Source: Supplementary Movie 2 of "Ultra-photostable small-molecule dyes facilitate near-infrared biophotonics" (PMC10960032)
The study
The authors make small cationic aminofluorene (AF) dyes that absorb and emit in the near infrared, and test them as stains, sensors and contrast agents in cells and mice.

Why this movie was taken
It belongs to a comparison of how dyes behave under intense light in cells. Brain capillary endothelial cells were stained with Cy7, a commonly used near-infrared dye (1 µM, 30 min, 37 °C), washed, and imaged repeatedly on an epifluorescence microscope with 808 nm excitation at 200 kW per square cm, 100 ms exposure per frame, 1000 nm long-pass emission. A companion movie shows cells stained with the dye AF3. Upper right: Cy7 fluorescence in greyscale (0 to 6500 counts), with a frame counter. Left: intensity profile of the first frame along the yellow dashed line. Lower right: intensity along the line (pixels) plotted against frame number. Scale bar 10 µm. The time between frames is not stated.

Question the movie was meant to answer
How does the fluorescence of Cy7-stained cells behave over repeated laser exposures?

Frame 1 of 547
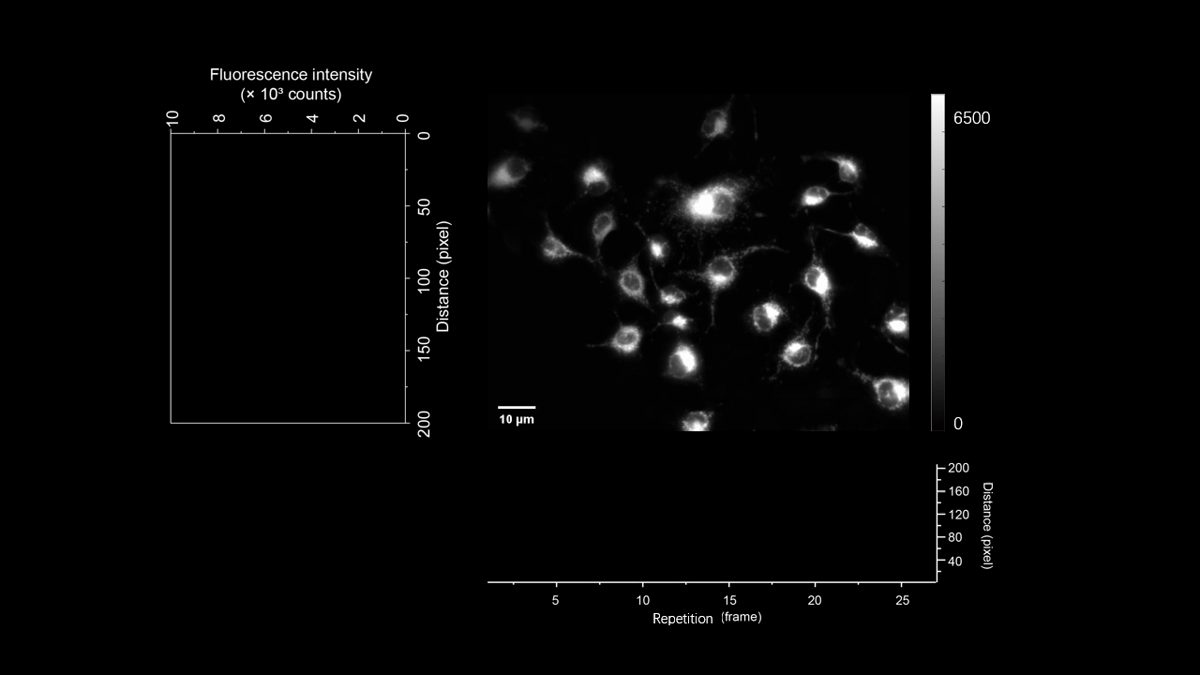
These brain capillary endothelial cells, which in the body join edge to edge to line vessels and form the blood-brain barrier, have taken up Cy7 and concentrated it in the cytoplasm. Here they sit sparsely, with compact bodies and thin processes rather than a sealed sheet. Each nucleus stays comparatively dim, ringed by dye, and many cells hold a dense mass on one side of it, where organelles crowd together. Fine grains extend into the processes and around the largest cell, so the dye is probably bound to membranes of mitochondria, endoplasmic reticulum or endocytic vesicles; without an organelle marker, the frame cannot say which. Weak signal over the nuclei may be partly out-of-focus cytoplasm, since this is epifluorescence.

The experiment tests how long this staining survives intense 808 nm light. In cyanines generally, excited dye can generate reactive oxygen that attacks the polymethine chain, ending fluorescence; the same oxidants can injure the host cell. Dye could also leave organelles if their membranes depolarize, so dimming alone would not separate bleaching from release. For now the cells are strongly stained, providing the starting point, although the brightest perinuclear regions appear to saturate the display and could hide early losses.

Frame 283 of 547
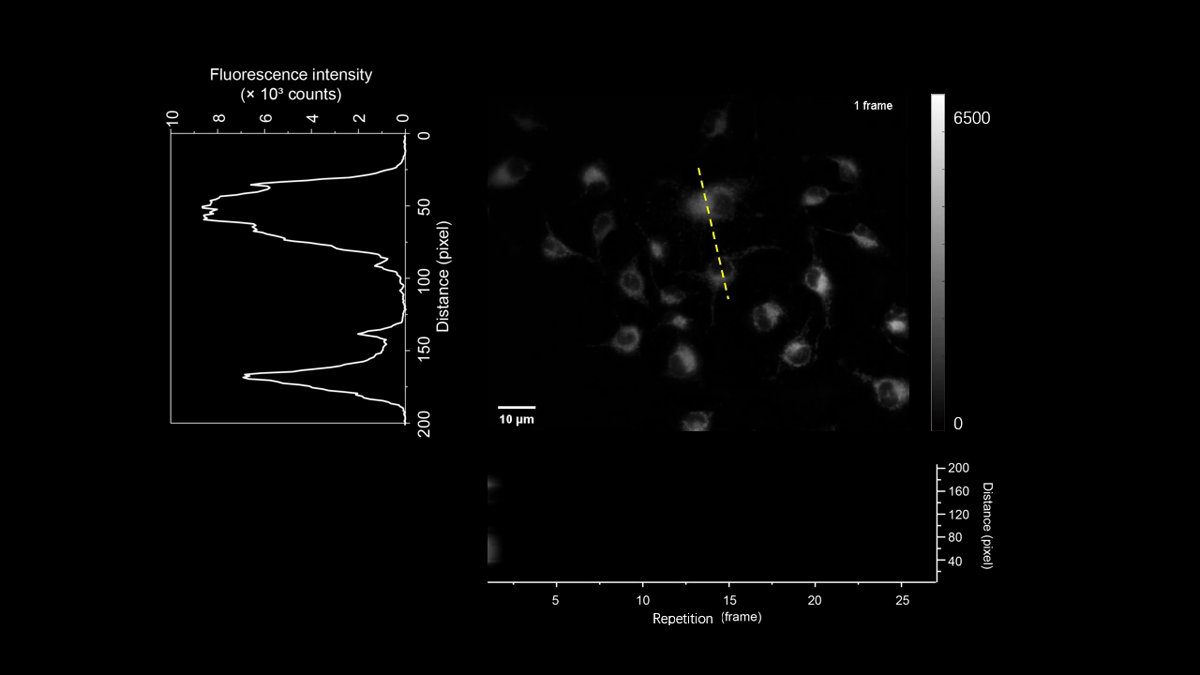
Cy7 has lost about two-thirds of its fluorescence in these endothelial cells after a single exposure. The counter started at 0, so count 1 is the second image, and the drop from the first is one abrupt step with no video blending. The first-image profile peaks near 8,500 counts in the large cell and 7,000 in the branched cell below it, so the brightest regions did start above the display ceiling and their loss is larger than the greys suggest. The large cell keeps about 27% of its unsaturated signal and the branched cell 29%, against 36-39% in many cells to either side; the large cell no longer outshines its neighbours. Cells beyond the large one, near the edge of the field, lost just as much, so if uneven light is the cause, it is probably strongest nearer the large cell than the field's centre.

Cell outlines and processes stay in place, with no retraction or rounding. Rapid destruction of the dye therefore fits better than cell collapse, although early injury need not alter shape, least of all between two successive images. Scaled for the overall loss, the large cell's outlying grains remain where they were, so they have dimmed with the rest rather than emptied into the cytoplasm.

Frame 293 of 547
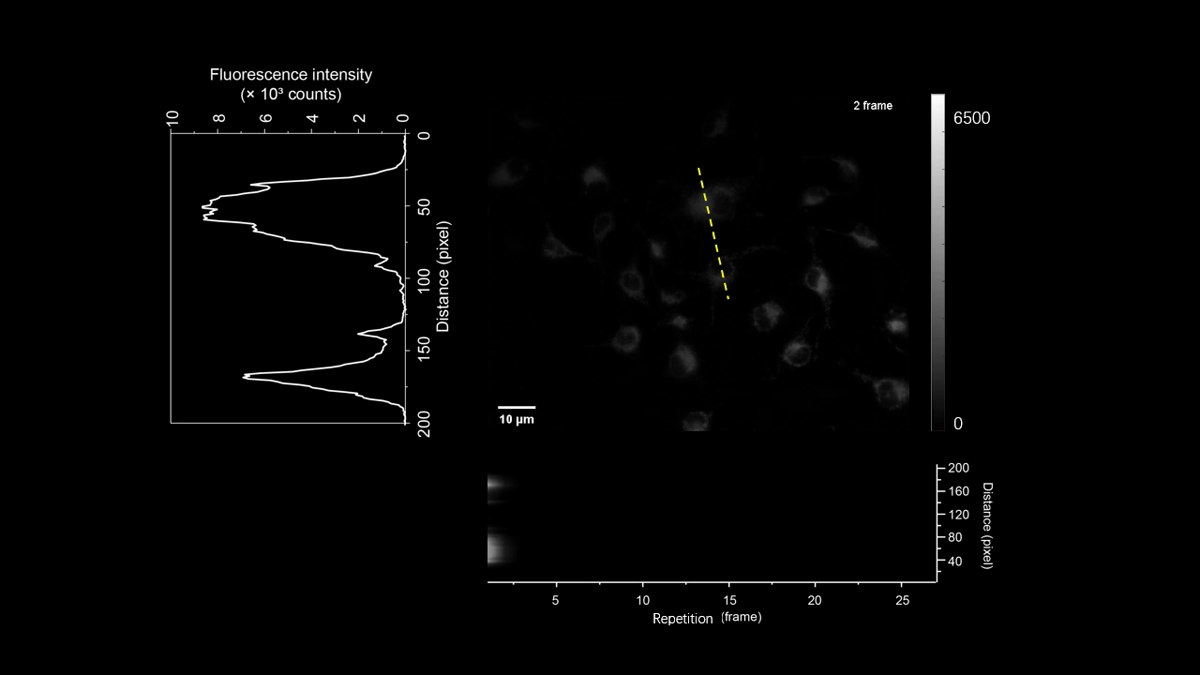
Cy7 loses more than half of its remaining fluorescence in every endothelial cell with the next exposure, including the outlying cells that had kept clearer staining. At count 2, the third image, about 11% of the starting signal is left in the large cell and 13% in the branched cell, against up to about 19% in the best-preserved cells. This step removes a smaller share than the first, leaving about 40-50% of the signal in each cell. The survival is now graded along the field: cells on the large cell's side keep 40-44%, those beyond the branched cell 48-50%. That does not fit a simple decline of light from the field's centre; a beam stronger toward the large cell's side is possible, as are differences between cells in dye surroundings or oxygen. The intensity record along the line has been drawn only to about this repetition, so its dark remainder says nothing yet about later exposures.

The remaining stain keeps its pattern: dark nuclei, perinuclear rings and lopsided organelle masses are all still in place. Dye released from organelles might be expected to brighten the nuclei relative to their rims or spread through the cytoplasm, yet the nuclei stay as dark relative to their rims as before, or darker. Destruction of Cy7 in place, probably by photo-oxidation, therefore gains support. Very dilute released dye could still escape detection. Cell shapes have not changed, which does not exclude oxidative injury.

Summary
Brain capillary endothelial cells took up Cy7 and held it in the cytoplasm, in rings around dim nuclei, lopsided juxtanuclear masses and fine grains, a pattern that suggests membrane-bound organelles. At frame 1 staining was strong, and the first-image profile peaked near 8,500 counts in the large cell and 7,000 in the branched cell. The counter starts at 0, so frame 283 (count 1) is the second image: about a third of the signal was left, with more in several outlying cells than in the large and branched cells. By frame 293 (count 2) every cell was faint, at about 16% on average. Each exposure lasts 100 ms, but the interval between exposures is unknown, so the loss can be dated only by exposure number.

Cyanines in general bleach when singlet oxygen, formed by the excited dye, cleaves them, and removing oxygen nearly stops Cy7 breakdown in solution [PMC13022889]. Here the residual stain kept its organelle pattern, the nuclei did not brighten relative to their rims and the cells kept their shape, so destruction of Cy7 in place is likelier than cell collapse or wholesale release. Neither oxygen chemistry nor cell health was measured. The movie's title calls these live cells, while the authors' remark on the companion movie speaks of a fixed-cell environment, so an unchanged shape is weak evidence of health.

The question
Cy7 fluorescence falls steeply, unevenly and in every visible cell, and it does not recover. The average left is about 34%, 16% and 9% after one, two and three exposures, about 1% by count 11, and essentially black by count 26, the last of 27 images. The intensity record along the line shows the same course, with traces to about repetition 10. The movie answers the question clearly. The bright cells in the last few video frames are the first image shown again as the animation restarts, not recovery. In the companion movie, AF3-stained cells still keep about four-fifths or more of their displayed signal after some 950 repetitions, so the Cy7 loss is not inevitable in such cells, provided the illumination was the same.

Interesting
First, the large and branched cells lost relatively more signal than cells toward the lower right, but cells beyond the large one lost just as much. Uneven illumination, strongest toward the large cell's side of the field, is a likely cause (moderate confidence), but local oxygen, dye load or antioxidant capacity could contribute. Mapping the beam, then moving the same cells across it with and without oxygen removal, would separate these.

Second, the loss slows: successive exposures remove about 66%, 54%, 43% and 36% of what is left. Dye in more and less protected sites, dye in more and less strongly lit places, or falling local oxygen could each do this (low confidence in which). Repeating the exposures with pauses of different length would test oxygen recovery.

Third, Cy7 gathers in a mass on one side of many nuclei. This could be clustered mitochondria, Golgi or endosomes; I am confident of the pattern, not of the organelle. Some related cationic cyanines colocalise with a mitochondrial marker and stain less when mitochondria are depolarized [PMC4303146]. Organelle markers, depolarization and uptake at 4 °C would test it here. The large cell's scattered grains stayed in place as they dimmed; restaining after exposure, with membrane-potential and viability probes, would test whether its organelles survived.

